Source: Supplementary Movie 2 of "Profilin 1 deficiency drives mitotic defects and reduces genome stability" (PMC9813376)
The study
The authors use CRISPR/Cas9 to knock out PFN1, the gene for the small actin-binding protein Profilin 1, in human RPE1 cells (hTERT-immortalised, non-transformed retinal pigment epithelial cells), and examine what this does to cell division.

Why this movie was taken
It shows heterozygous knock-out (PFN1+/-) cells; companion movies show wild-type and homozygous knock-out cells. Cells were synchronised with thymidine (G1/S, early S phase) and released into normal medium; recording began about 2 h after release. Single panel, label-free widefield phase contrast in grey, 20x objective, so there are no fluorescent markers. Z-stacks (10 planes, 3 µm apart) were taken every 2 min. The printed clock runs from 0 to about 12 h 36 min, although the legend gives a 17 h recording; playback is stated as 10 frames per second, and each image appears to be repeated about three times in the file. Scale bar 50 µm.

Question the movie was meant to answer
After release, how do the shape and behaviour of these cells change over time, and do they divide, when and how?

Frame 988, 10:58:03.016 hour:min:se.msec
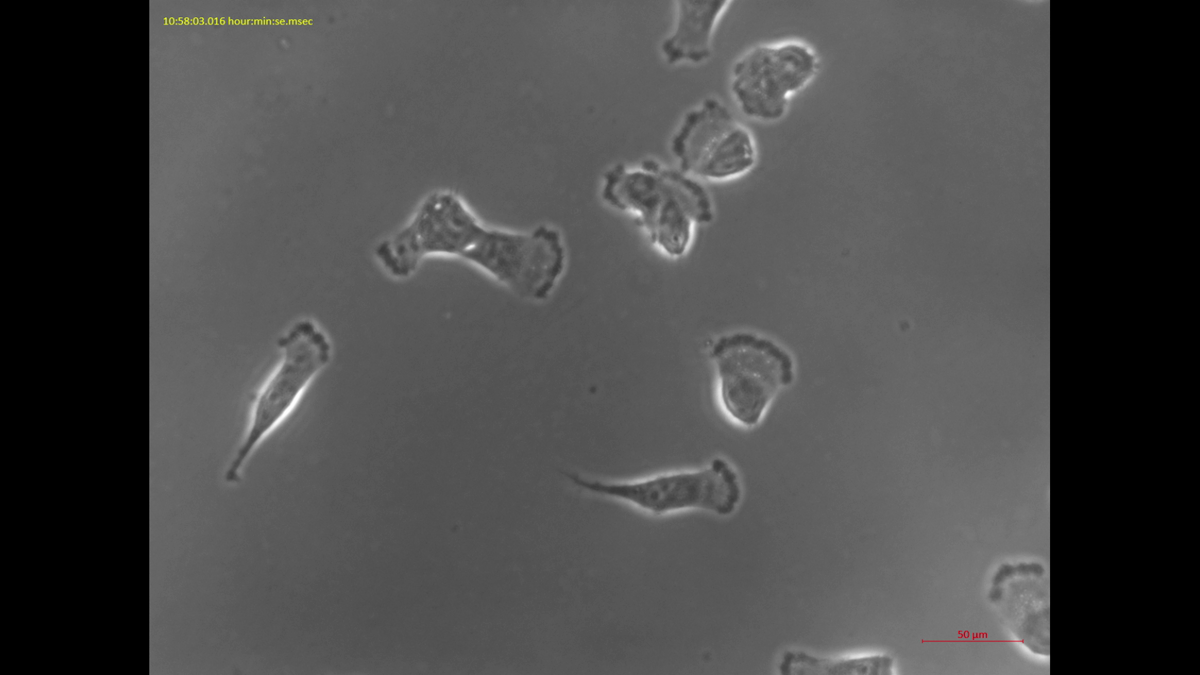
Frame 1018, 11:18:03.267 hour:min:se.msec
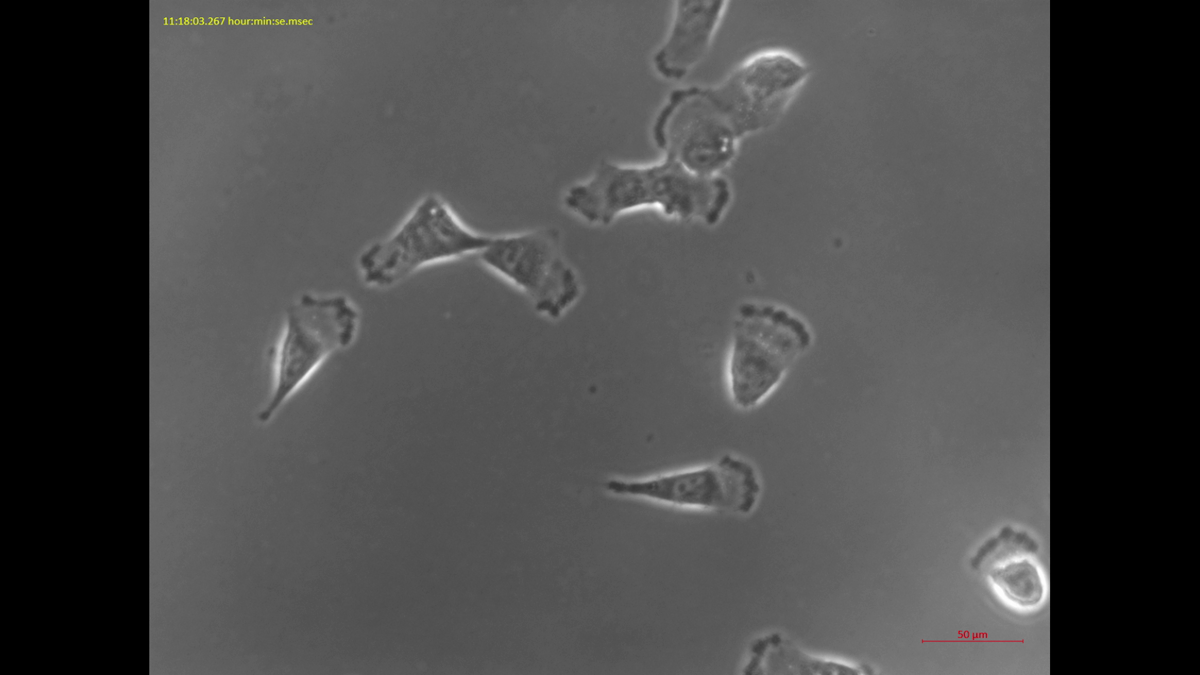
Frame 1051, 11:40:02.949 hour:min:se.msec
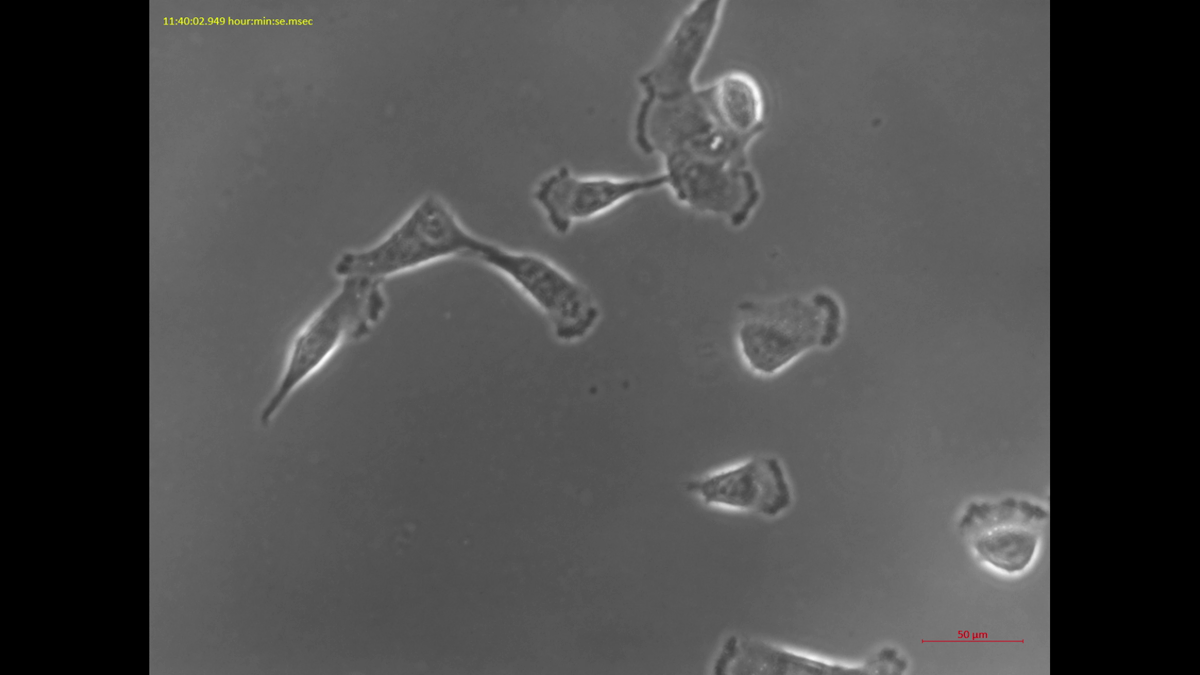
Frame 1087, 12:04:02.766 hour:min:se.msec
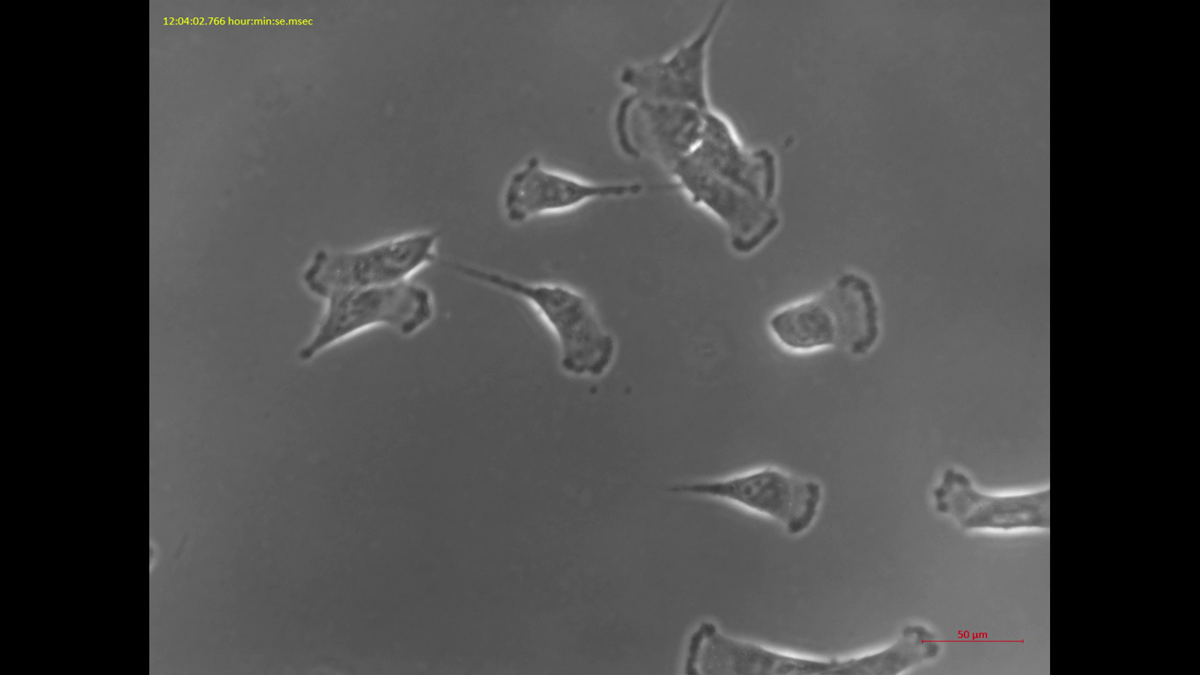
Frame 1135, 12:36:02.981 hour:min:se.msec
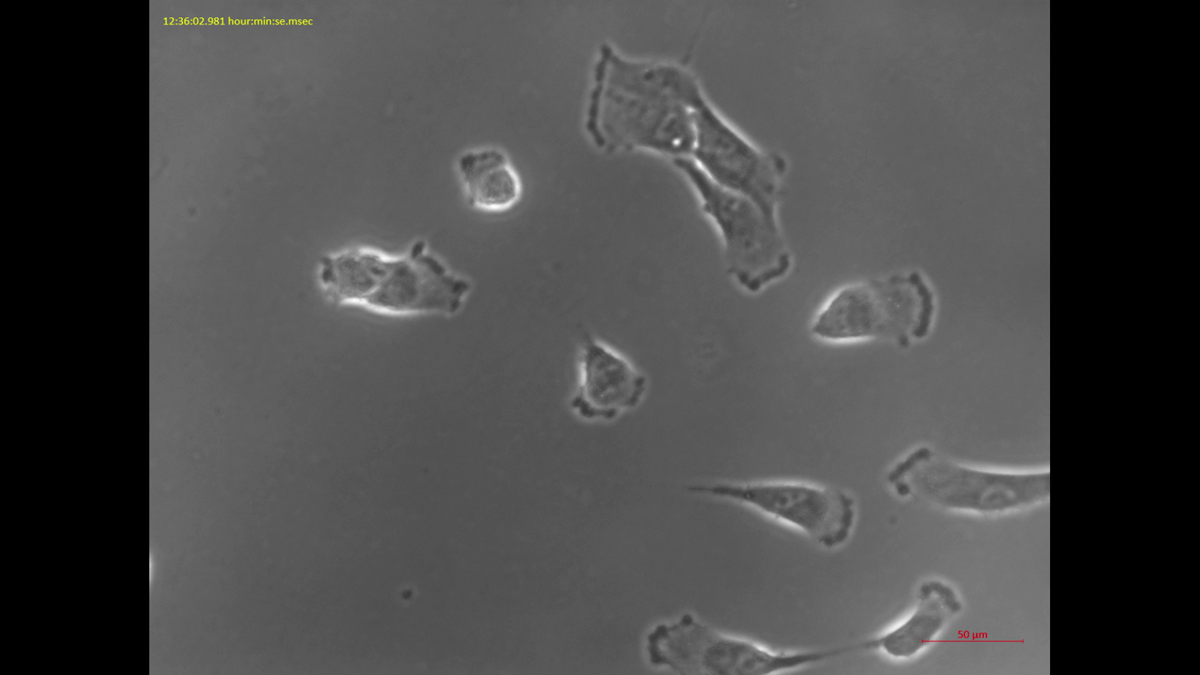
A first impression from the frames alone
A cell known to have divided about 3.5 h earlier adopts the half-rounded, haloed form without entering mitosis. Seen: the free daughter of the second division (furrow about 8:12, separated 9:32 to 9:34) can be followed across the contact sheets as the fan-shaped cell. Around 11:52 to 12:04 its rear becomes a thick, oval, brightly haloed body with a nuclear outline, while a ruffled lamellipodium stays in front. By 12:14 to 12:36 it is flatter. The tracked daughter of the first division, which is the central stick-slip cell, shows a similar haloed rear around 10:06 to 10:12, about 7 h after its furrow. Inference: a cell that has just divided is very unlikely to be trying to round for another mitosis, at least in the second-division case. This shape can therefore arise from contraction during migration alone. That makes it an internal control for the later cells read as struggling to round up. It does not show that every such cell is in interphase.

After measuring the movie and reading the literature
Newly divided cells also look half-rounded
Three cells followed after dividing in this movie later pulled, at least weakly, into the bright half-rounded shape that the paper reads as a failed attempt to enter division, so that shape alone does not show that a cell is trying to divide.

When an adherent cell prepares to divide it rounds up, and in phase contrast a thick round cell shines. The source paper reports that Profilin 1-deficient cells round up only partly, again and again, and reads this as failed attempts to enter mitosis. Does that half-rounded shape need a mitotic cell?

What cannot be tested comes first: this movie has no chromatin or cell-cycle marker, so interphase and contraction are inferred.

Two divisions give cells of known age. All 3 daughters that could be followed free half-round by eye; the fourth could not be scored. The cell the reader named, from the 8:12 division, is the weakest. At 11:48-11:52 its rear is an oval haloed body with a nuclear outline behind a ruffled front. Halo area rises from about 640-720 to 1242 pixels and returns to 731, but the event does not cross my strong-halo threshold and is not this cell's largest.

The stronger evidence is from the first division (furrow 3:08). Daughter A half-rounds at 5:08, 5:56 and 10:06, and sister B near 5:24. None becomes a sphere, plate or furrow; the two true mitoses have over four times the strong-halo area, though only about twice per cell area in the one compared. In the homozygous movie 1 of 2 separated daughters does the same about 4.5 h after dividing; its sister and a still-joined pair do not. I did not see it in wild-type cells, but those are crowded, so dependence on Profilin 1 is untested.

A second mitosis two to seven hours after the first is implausible, so the non-mitotic reading of these daughters stands. The cause is less sure: loss of a tail or stalk clearly precedes 3 of 6 events, and not the named one.

The control has limited reach. Known daughters reach a strong-halo fraction of 0.094; unseen-history cells reach 0.158. It covers weak and moderate half-rounding. The strongest cases may be true failed entries, and the paper shows fixed metaphase cells that are not round.

Why it matters: Supplementary Fig. 3c, offered for defective mitotic rounding, shows a haloed rear and ruffled front without a DNA marker, much like these daughters, though nearly round at one time point. Fig. 3b counts completion "following the round up", so scoring interphase shape change as a round-up would lower it. I cannot tell whether that happened.

Interphase cells can round after partial de-adhesion, superficially like mitosis (PMC10165398). This is a new case of that kind, useful as a caution; H2B or FUCCI scoring by lineage would settle it.

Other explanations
1. Abortive mitotic entry (paper's reading) in these daughters. For: shape resembles Supplementary Fig. 3c. Against: 2-7 h after their own division, persistent lamellipodium. 0.02 for known daughters; open for unseen-history cells, since incomplete mitotic rounding exists (Fig. 3f; Supp. Fig. 6b legend). 
2. Wrong lineage. Against: continuous morphology every 8 min or less, tracks either side of the gap. 0.02 for C, 0.03 for A. 
3. Focus or display artefact. Against: by eye, neighbours in the same frames do not brighten together. 0.02. 
4. Slow post-mitotic re-spreading. Against: daughters first flatten, events begin about 2 h later and recur. 0.05 as sole cause. 
5. Dying cells. Against: they re-spread and keep crawling. 0.02. 
6. Two populations: weak/moderate events are interphase, the strongest in unseen-history cells are real failed entry. For: those exceed all assured daughters (0.158 versus 0.094). Not excluded; about 0.4 for the movie as a whole.

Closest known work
Nearest opened: PMC10165398 (passages), Dynamics of cell rounding during detachment: interphase HeLa cells round actively by actomyosin after partial de-adhesion and superficially resemble mitotic rounding; it used Accutase. Left as new: a spontaneous, partial, reversible case in Profilin-1 deficient RPE1 daughters of known age, bearing on this paper's scoring. PMC9813376 (source, opened): same shape, read as failed mitotic entry. PMC10551030 (passages), ALFI: label-free RPE1 annotation needing rounding plus condensed chromosomes for mitosis; not this case. PMC10881163 (abstract only): fibroblasts retract a narrow tail abruptly; no cell-cycle link. PMC2360229 (abstract only): Profilin-1 loss lowers adhesion and raises motility in breast cells; no rounding or mitosis scoring.

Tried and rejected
Halo threshold from Movie 2 applied to Movie 3: lower contrast and debris joins masks, so only a within-cell comparison was kept. Pooled known daughters versus all others (frames over 400 strong-halo pixels: 16% versus 19%) not used as a test: frames are not independent and others may be daughters. Movie 5 as chromatin test: outline too poor. Tracks 150/151 as daughter B: identity lost in contact (5.76-8.00 h). Lower-right strongly haloed cell (1009-1039) as the second daughter of division 2: not established, enters from the edge.

